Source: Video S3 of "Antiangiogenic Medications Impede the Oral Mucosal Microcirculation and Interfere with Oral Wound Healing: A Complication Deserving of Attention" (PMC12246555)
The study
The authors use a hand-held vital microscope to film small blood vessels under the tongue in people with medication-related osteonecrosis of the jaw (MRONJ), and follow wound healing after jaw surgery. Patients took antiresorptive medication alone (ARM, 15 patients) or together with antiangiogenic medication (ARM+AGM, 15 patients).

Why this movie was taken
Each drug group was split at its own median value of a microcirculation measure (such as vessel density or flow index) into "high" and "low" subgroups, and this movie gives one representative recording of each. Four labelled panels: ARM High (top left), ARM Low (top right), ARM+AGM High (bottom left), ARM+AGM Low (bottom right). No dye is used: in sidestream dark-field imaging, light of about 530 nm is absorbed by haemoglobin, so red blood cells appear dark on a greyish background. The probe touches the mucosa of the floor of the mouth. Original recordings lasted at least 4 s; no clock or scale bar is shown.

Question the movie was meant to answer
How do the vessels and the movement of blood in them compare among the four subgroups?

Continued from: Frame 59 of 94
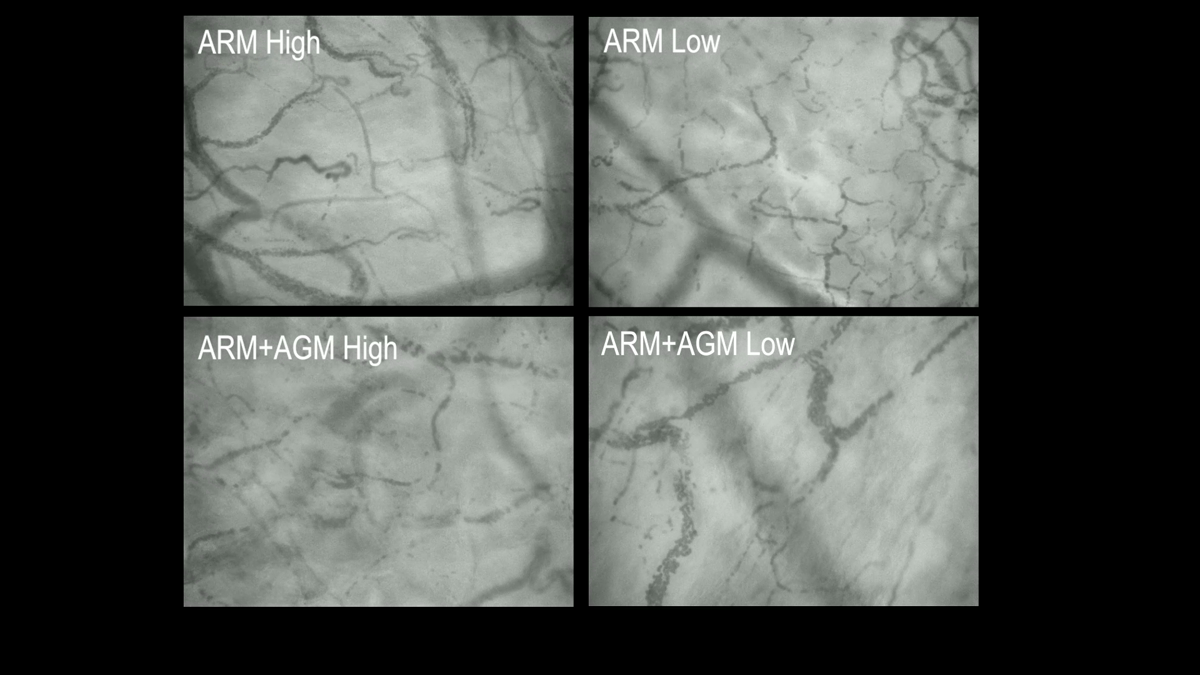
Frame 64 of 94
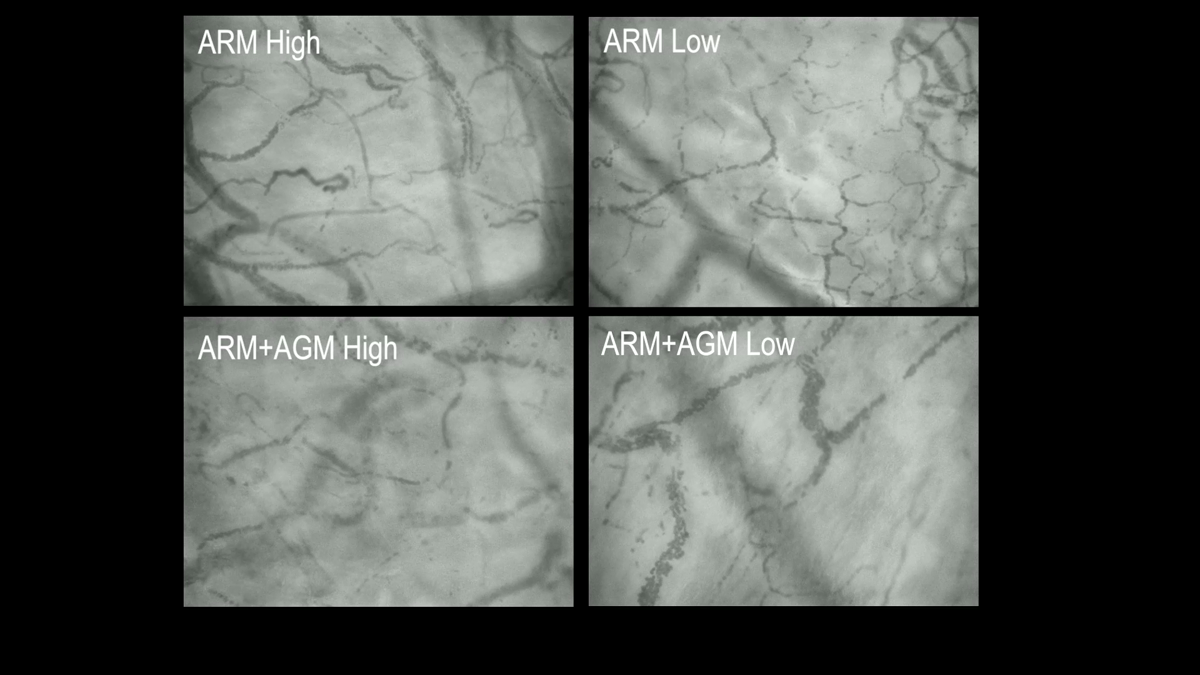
The dense red-cell train in ARM+AGM High leaves the hairpin and climbs the oblique limb toward the vessel it joins, advancing about 3% of the field width per frame. The limb had been plasma-filled, so it darkens from the hairpin end upward, while the joining vessel ahead waits with a dense column of its own. The curved capillary's column hardly moves, which shows how unevenly flow is shared even within this "high" field.

In ARM+AGM Low, red cells leave the upper end of the long venule faster than they are replaced, and the sparse cells near its junction thin further. The packed column behind now begins as a loose, narrow tip that moves slowly toward the junction. The forked venule and the broad venule receiving these cells stay filled and sharp, so this is local plasma filling rather than lost focus.

ARM Low's polygonal mesh regains continuity, so the earlier thinning was temporary and not vessel loss. In ARM High, the winding vessel stays filled until its far end begins to pale, and another plasma-rich stretch enters the upper side branch.

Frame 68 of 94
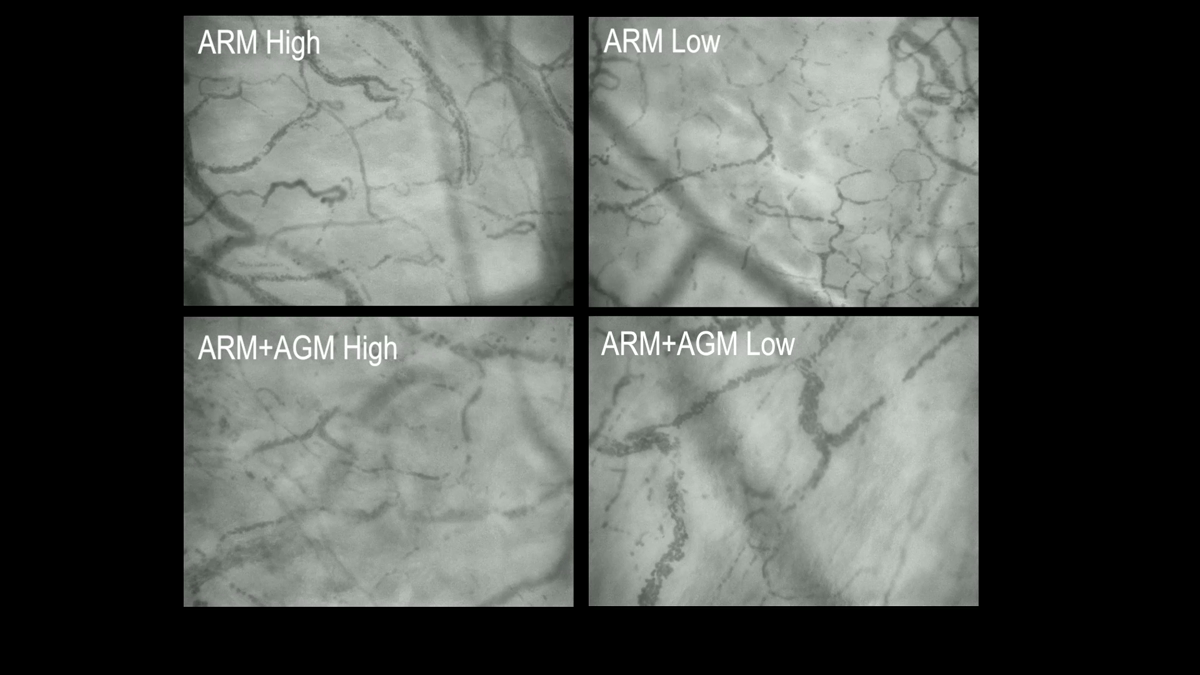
Plasma passes through ARM High's lower winding vessel from its far end toward the grainy column that receives it. The far part pales first, the middle is then reduced to short fragments, and red cells refill the far stretch while the gap moves on toward the grainy column. Neighbouring vessels stay visible, so a passing gap is likely, although tissue motion doubles some fragments and could exaggerate the break. The steady filling of the preceding frames was therefore only a pause between gaps.

In ARM+AGM High, the dense train reaches the junction at the top of its oblique limb and meets the column in the joining vessel. A short third limb then fills beyond them, so two inflows and one outlet form a fork, as expected at a small collecting junction. A sideways shift of the bed coincides with arrival, but the train had been approaching for several frames. The curved capillary's dense column stays put above its scattered cells.

ARM+AGM Low's long venule keeps its depleted upper end, while its clumps creep slowly toward the junction. ARM Low's mesh remains perfused, with only minor beading.

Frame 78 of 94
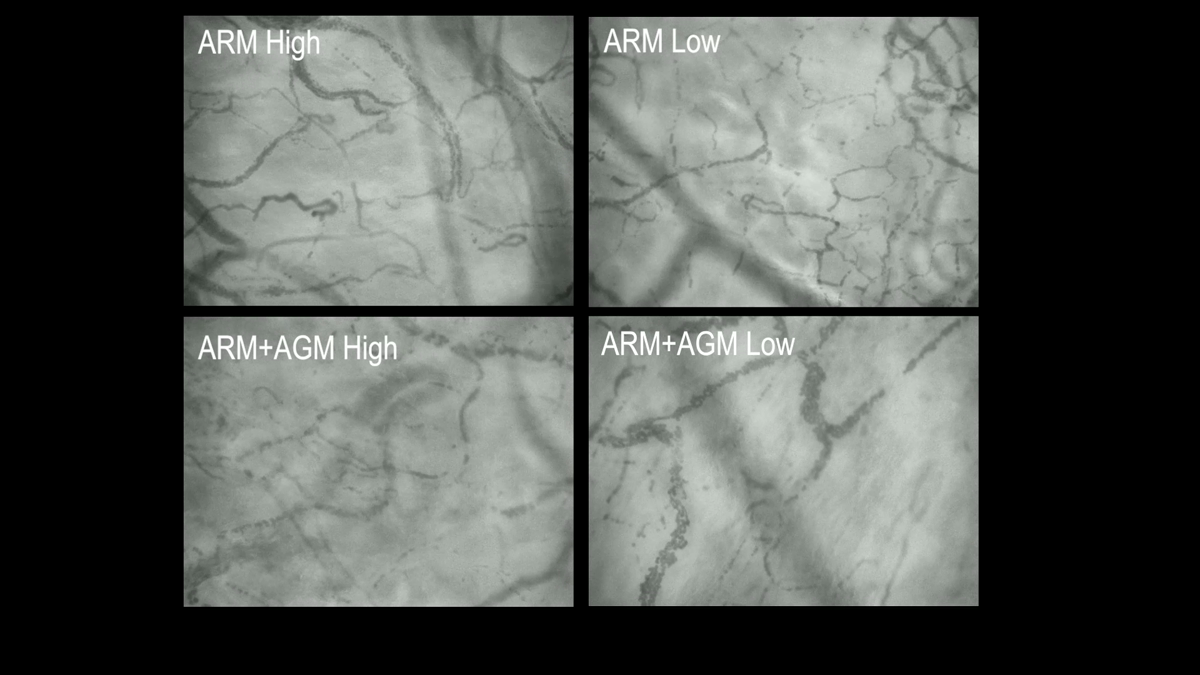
Red cells in ARM High again pass through the small vessels in separate trains. In the lower winding vessel, the remaining gaps reach the grainy column and one continuous column follows, so the break was a brief plasma-rich interval. The capillary that leaves the arch stays full for most of the interval and then loses its lower end; one frame later a new column enters there from the arch, and after another the gap lies higher, above a longer column. Neighbours remain sharp, so this is one gap moving away from the arch toward the venule, as earlier.

In ARM+AGM High, the dense train drains through the fork's outlet, filling the bend before its tail clears. The oblique limb behind it is left with fine, sparse rows of cells, so the fork vanishes because the train has passed.

In ARM+AGM Low, cells advancing slowly from below again occupy the depleted upper end of the long venule as a loose, narrow string. ARM Low's mesh looks more beaded at the end, but several loops change together, so focus or contact may contribute.

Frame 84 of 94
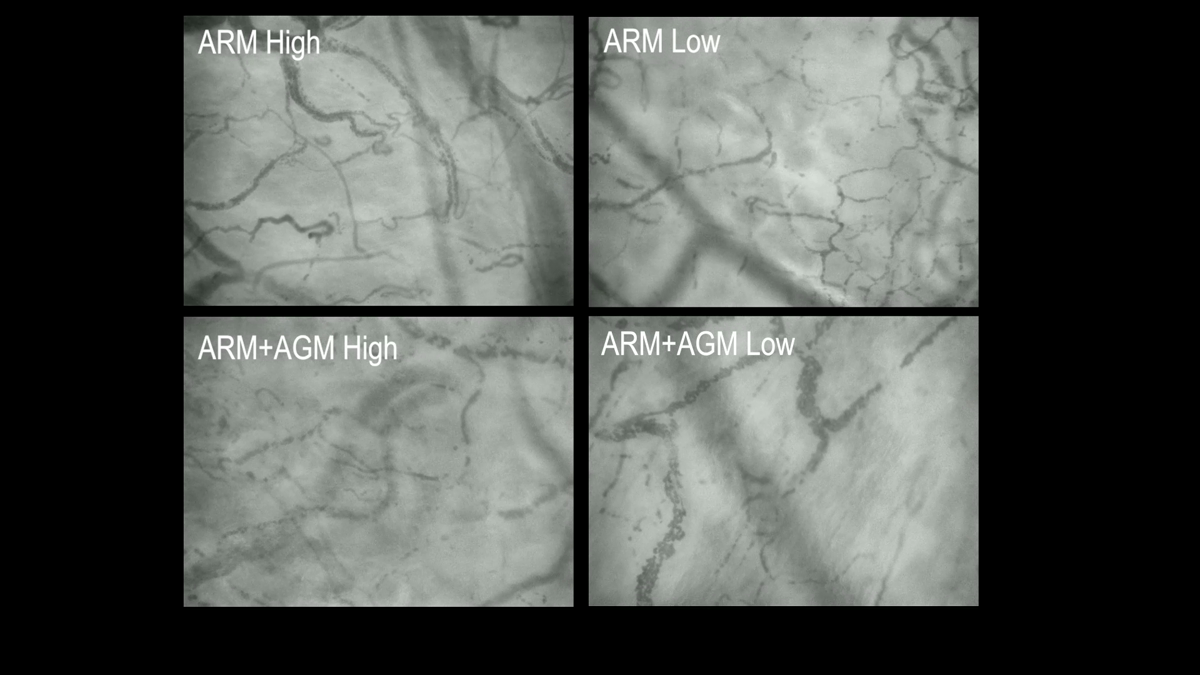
Red cells refill ARM High's capillary above the arch in an order that shows flow away from the arch. The plasma gap climbs to the branched junction with the grainy venule, and the dense column behind it lengthens stepwise from the arch end until it reaches the same junction. A brief second weak stretch then follows along the capillary and clears. Neighbouring vessels stay sharp, so passing trains are likelier than refocusing, and drainage into the venule fits this filling. The winding vessel stays filled throughout, and a fine hook becomes visible at its end.

ARM+AGM Low's long venule regains a fuller, still loose string of red cells at its upper end. The coarse clumps behind it keep creeping toward the junction, so delivery is slow but not stopped, while the forked venule remains almost still.

In ARM+AGM High, the fine parallel rows weaken as sparse cells continue through the hairpin limb, and the curved capillary's column stays put. ARM Low's column beside the crease stays filled while nearby loops remain faint and beaded, so perfusion is uneven.

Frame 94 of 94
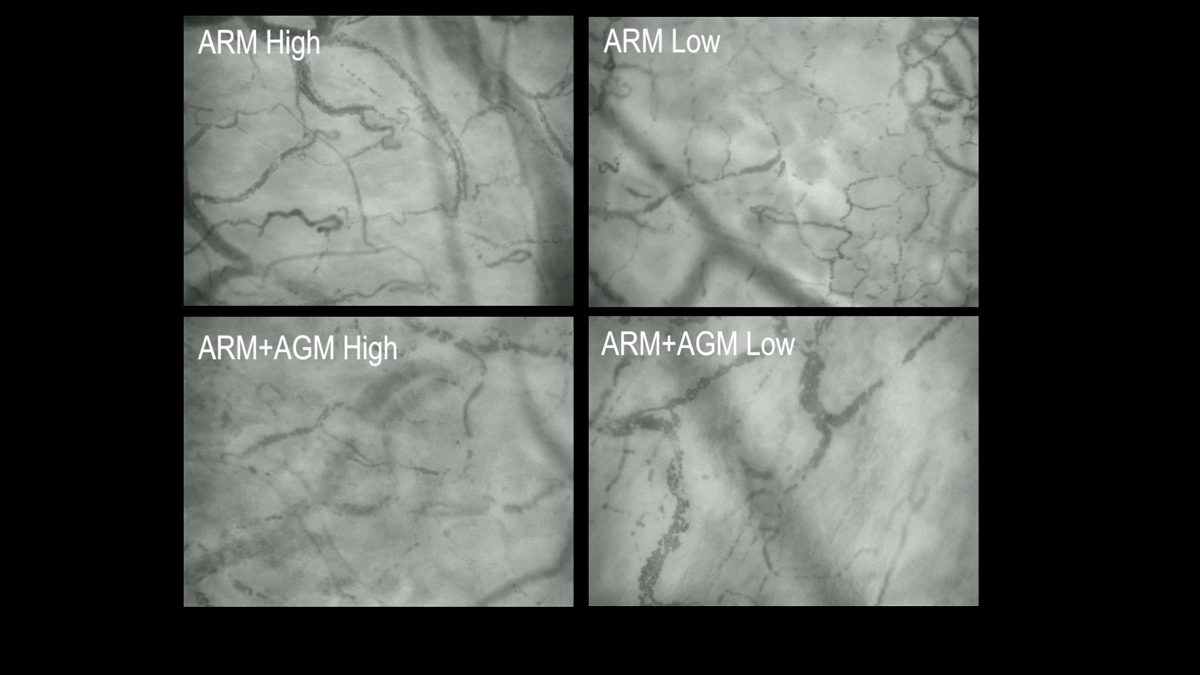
Red cells in ARM High pass along a fine capillary that reaches the lower end of the paired grainy venules. Late in the interval, a short column appears at the capillary's far end, spans more of it in the next frame, and by the last frames lies as a short tortuous column beside the venule. That order shows a train moving toward the venule, although a skipped train could mislead. Nearby vessels stay sharp, so focus alone is unlikely.

ARM Low's mesh shows nearly complete polygonal loops. In the branching capillary, beaded cells move toward the bend, where a dense column creeps on. In ARM+AGM High, the curved capillary's dense column keeps its place and length above scattered cells. ARM+AGM Low's long venule retains a granular string at its upper end, while its coarse clumps creep toward the junction.

Across the movie, flow is fastest in ARM High and most uneven in ARM+AGM High, where quick trains pass a nearly stalled capillary. It is slow in ARM Low and slowest in ARM+AGM Low, whose forked venule is almost static. One recording per subgroup cannot attribute this to the antiangiogenic drug.

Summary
Arterioles feed capillaries, where oxygen leaves the blood, and venules collect it; only red cells are visible here, so plasma-filled vessels disappear. The movie shows persistent vessels whose red-cell filling changes. In ARM High, plasma gaps and trains repeatedly move toward venules: along a side branch (4–27 and later), through the winding vessel (26–35, 37–46, 64–78), and from the arch to a branched venule (16–20, 76–79) at about 7% of the field width per frame. ARM Low keeps a fine, beaded mesh with slow flow, about 0.1–0.4% per frame in its branching capillary, which nearly stops at its bend (41–59); a blur over the mesh (7–16) is focus or contact. ARM+AGM High carries dense trains through one path, ending at a collecting fork (1–15) and seen from entry to fork (41–70), while a nearby curved capillary stays nearly still. In ARM+AGM Low, the long venule's clumps creep toward its upper junction at 0.1–0.35% per frame, slowing after about 46, and its upper end thins by 64–68 and refills by 84; the forked venule hardly moves. No clock is shown, so times are frame numbers.

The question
Largely answered for these four recordings. ARM High has many filled small vessels and venules and the fastest transport (16–20, 23–27, 76–79). ARM Low has many fine capillaries but slow flow (1, 39, 94), so "low" does not look like few capillaries. ARM+AGM High has fewer, interrupted segments and very uneven flow, from quick trains to a nearly stalled column (41–70). ARM+AGM Low has sparse capillaries, slow flow and a nearly static venule (1, 39, 64, 94). High and Low therefore differ clearly in flow within both drug groups, which probably suits a flow measure better than density. In common scoring these patterns would range from continuous to sluggish, intermittent or absent flow (PMC4031374). The speed ranking assumes shared playback rate and magnification. The splitting measure is not identified, and one recording per subgroup cannot establish a drug effect or link to healing.

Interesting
1. In ARM+AGM Low, the long venule creeps and thins at its upper end while the forked venule hardly moves (1–94). Pressure may differ little along the forked venule, its outflow may be blocked, or the probe may press on it. I am confident of the pattern, not the cause. Longer recordings with simultaneous pulse and probe-pressure measurement could test this.

2. Coarse clumps persist in that panel's venules (1–94) and keep their arrangement as they creep. They could be aggregates, which form at low shear (PMC6842957), or simply cells resolved because they move slowly. Confidence in aggregation is low. Shorter exposures, and measured fibrinogen, haematocrit and red-cell aggregability would help separate these.

3. In ARM+AGM High, a dense train moves quickly to the coil and more slowly beyond it, while the curved capillary's column hardly moves (41–70). Uneven red-cell division at branches, a leukocyte holding back cells, or arteriolar tone could produce trains. I am confident of the train, unsure of its cause. Labelled leukocytes and upstream arteriolar recording could distinguish these.

